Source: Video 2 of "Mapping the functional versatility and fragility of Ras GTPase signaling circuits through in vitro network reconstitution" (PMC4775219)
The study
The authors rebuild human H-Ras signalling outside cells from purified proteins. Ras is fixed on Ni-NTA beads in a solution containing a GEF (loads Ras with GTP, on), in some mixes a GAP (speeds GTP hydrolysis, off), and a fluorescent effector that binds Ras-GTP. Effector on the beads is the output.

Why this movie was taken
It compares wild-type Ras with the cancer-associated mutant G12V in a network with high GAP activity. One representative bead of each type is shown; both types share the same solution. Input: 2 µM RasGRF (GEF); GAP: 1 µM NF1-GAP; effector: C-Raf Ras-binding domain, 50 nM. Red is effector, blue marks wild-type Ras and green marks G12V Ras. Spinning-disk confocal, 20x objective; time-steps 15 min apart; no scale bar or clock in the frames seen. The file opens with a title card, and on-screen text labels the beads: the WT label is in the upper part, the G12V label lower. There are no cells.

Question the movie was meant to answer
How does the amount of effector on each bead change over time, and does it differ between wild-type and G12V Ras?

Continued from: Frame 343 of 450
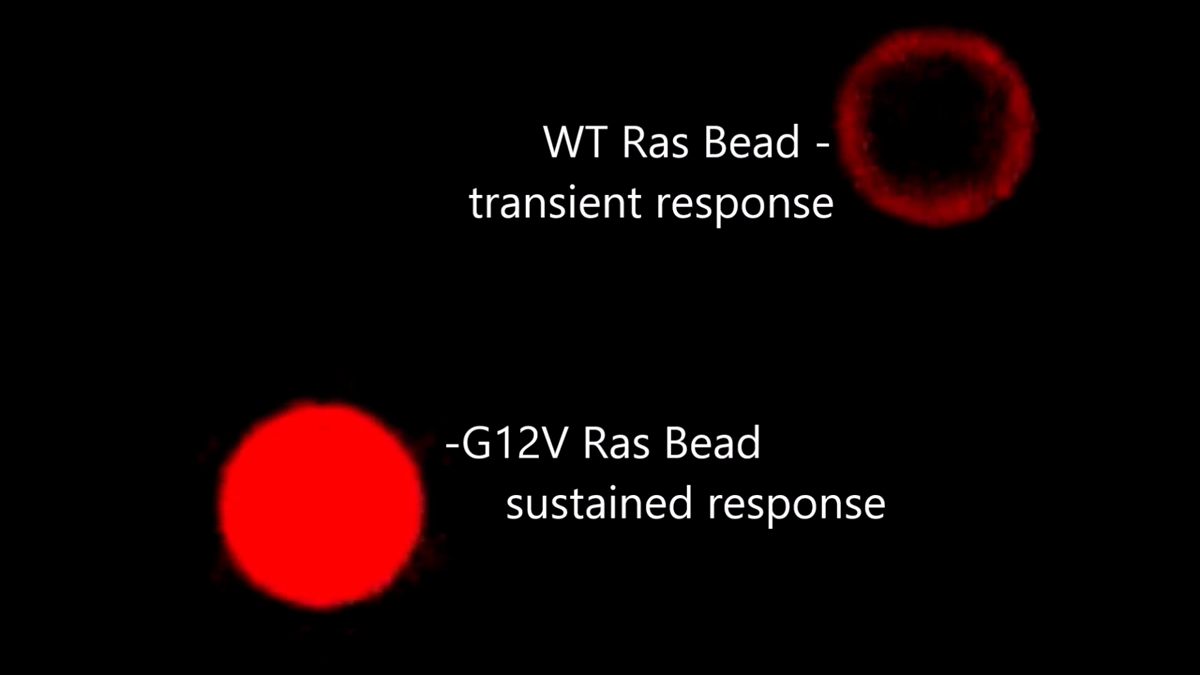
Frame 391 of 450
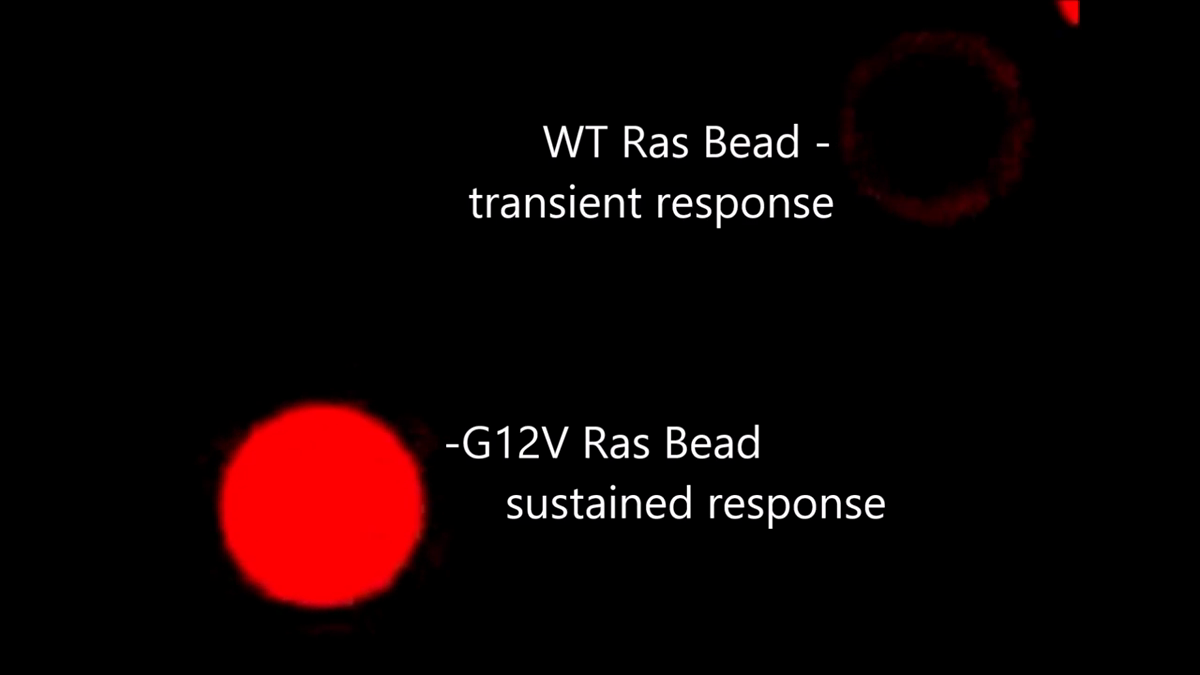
Wild-type Ras continues to shut off: its bound C-Raf Ras-binding domain declines steadily over several images, to about a twentieth of its peak, until only a faint, broken rim remains around an empty interior. G12V Ras stays at display saturation, so the two alleles now hold nearly opposite outputs in the same solution.

A nanomolar effector complex would be expected to come apart far faster than 15 minutes, so a decline spread over many time-steps is too slow to be simple unbinding. It more likely follows a gradual drop in wild-type Ras-GTP, as NF1-driven cycling probably converts GTP to GDP and RasGRF, which only speeds exchange, loads whichever nucleotide is abundant. G12V's persistence fits slow hydrolysis.

Competition for effector could still contribute. G12V has stopped widening and its fringe has levelled off, so it no longer shows the gain that accompanied the earlier wild-type fall, though saturation could hide more; wild-type Ras keeps falling all the same. A small part of another effector-rich object lies beyond the wild-type bead in the last two images. It changes position between them, so it is probably drifting past, and too little of it is in view to tell its allele.

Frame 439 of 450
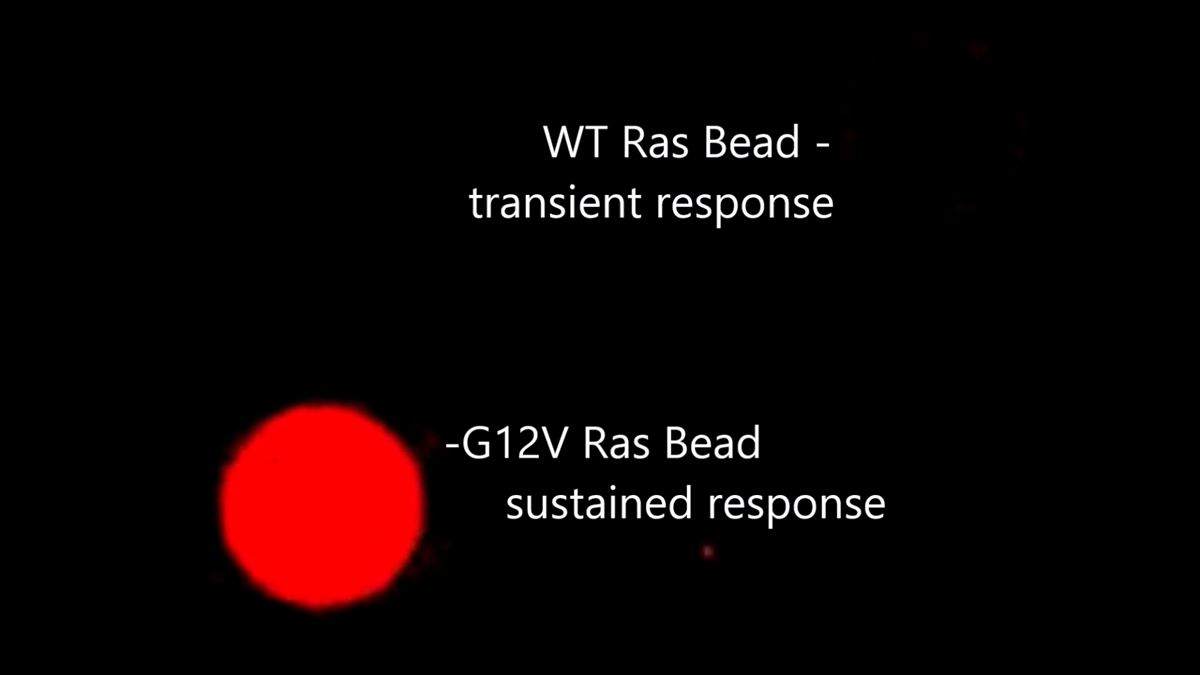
Wild-type Ras has now almost completely shut off: its bound C-Raf Ras-binding domain thins to broken patches and then to a few specks at the bead edge, well under a hundredth of its peak, with no lasting rebound, while G12V Ras stays at display saturation. A GEF and GAP working at constant rates would normally settle at a plateau, so the near-complete fall suggests that the balance kept shifting, probably as NF1-driven cycling replaced GTP with GDP. That cannot be the whole story, because RasGRF could also reload G12V with GDP. G12V's persistence suggests that enough GTP remains for an allele that barely hydrolyses it, or that saturation hides a slow decline. The fringe around the G12V bead dims slightly over this interval, which would fit a small hidden loss, though a slight focus change could do the same.

Competition for the 50 nM effector could still deepen the wild-type loss, but is unlikely to be enough alone, since wild-type Ras stays on beside G12V in the companion movie without GAP. The effector-rich object beyond the wild-type bead was gone by the next image, and small bright particles pass elsewhere later, so these are probably drifting through the solution.

The movie thus shows a transient output for wild-type Ras and a sustained one for G12V under high GAP.

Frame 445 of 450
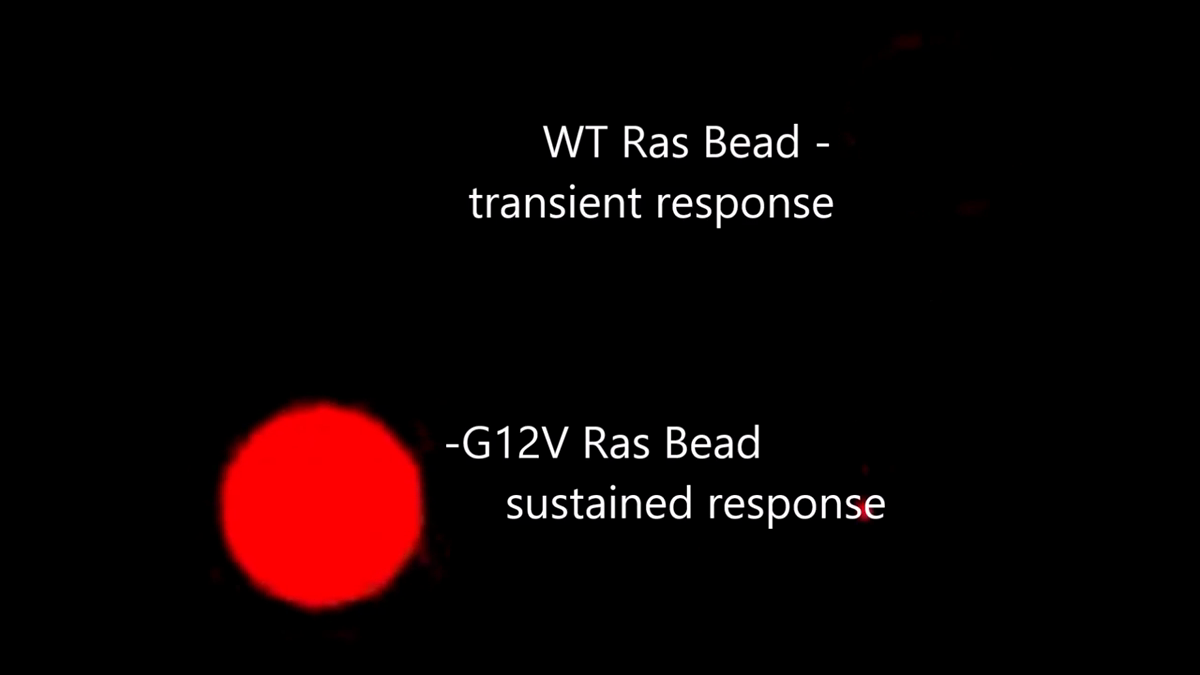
Wild-type Ras stays off and G12V stays on: the wild-type bead has no continuous rim of C-Raf Ras-binding domain left, while G12V remains at display saturation. The lack of a real rebound suggests that wild-type Ras is at or near a mostly GDP-bound end state. G12V's signal shows that fluorescent effector can still be retained in this solution, so failed or bleached effector does not explain the wild-type loss.

The last faint patches shift between images but all lie in the bead's outer shell, where its Ras marker was densest, and none lies in the interior. They are therefore probably a trace of residual effector on wild-type Ras close to the display threshold. The brighter, isolated particles seen away from the beads are a different thing and probably drift in the solution.

The way the GAP shuts wild-type Ras down remains open: GTP turning into GDP through NF1-driven cycling is my favoured guess, with competition for effector possibly contributing. Adding fresh GTP, or running wild-type beads alone, would help separate these.

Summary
H-Ras on beads binds the C-Raf Ras-binding domain when GTP-bound. RasGRF exchanges its nucleotide, and NF1-GAP speeds hydrolysis back to GDP. The title card fills the movie to about frame 210. Frames 211–270 identify the beads by their markers, and frames 271–288 show no detectable effector. Both alleles first show effector at frame 289, G12V more strongly, and G12V saturates the display in the next image. The effector image changes every six frames, so if each is one 15-minute step, wild-type output peaks about 30 minutes after it appears (frame 301), halves in about another hour (325), is near a quarter of its peak by 343 and a twentieth by 391, nearly four hours after the peak. By 439–445 only traces remain at the bead edge. G12V stays saturated for the roughly 6.5 hours of visible response. Wild-type Ras is therefore activated and then shut off, probably as NF1-driven cycling turns GTP into GDP and RasGRF reloads GDP. In the companion movie without GAP both alleles rise together and stay high, so the wild-type shutdown probably depends on NF1-GAP. G12V resists, consistent with its known GAP insensitivity.

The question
Effector on the wild-type bead rises, peaks and falls almost to nothing, while G12V gains effector faster and keeps a high level to the end. The movie answers clearly that the alleles differ in this pair of beads: frames 289–301 show the wild-type rise and peak, 301–343 the main fall, and 343–445 the continued loss beside persistent G12V signal. It answers only partly how much they differ. Saturation hides G12V's true peak and any slow change, the dark cut-off hides weak wild-type binding, there is one bead per allele, and Ras amounts are not compared. How NF1-GAP brings output so low is not shown. The captions state the authors' conclusion, but the bead images support it independently.

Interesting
1. Wild-type output falls almost to nothing instead of settling at a plateau. Something probably shifts slowly, most likely the GTP/GDP ratio (moderately sure). Competition from G12V alone is unlikely, because wild-type Ras stays on beside G12V without GAP, but it could add to the fall. Add GTP late or include a GTP-regenerating system; either should restore or prolong output. Wild-type beads alone would test whether G12V takes effector from them.

2. G12V starts without detectable effector, shows a strong rim with a dimmer interior in one image and saturates in the next; it also starts dark without GAP. The mutant probably begins largely GDP-bound and needs nucleotide exchange to turn on (moderately sure; the display threshold may hide early binding). Omit RasGRF or preload G12V with GTP.

3. Wild-type effector sits mainly in a rim, and the interior empties first, although the marker shows Ras inside. The interior is equally dark at similar rim brightness during the rise and the late fall, and the marker is weaker there too, so a display cut-off on less interior Ras is the simplest reading (moderately sure). Capture of scarce effector by outer Ras remains possible. Vary effector concentration and Ras density, and measure unclipped radial profiles.

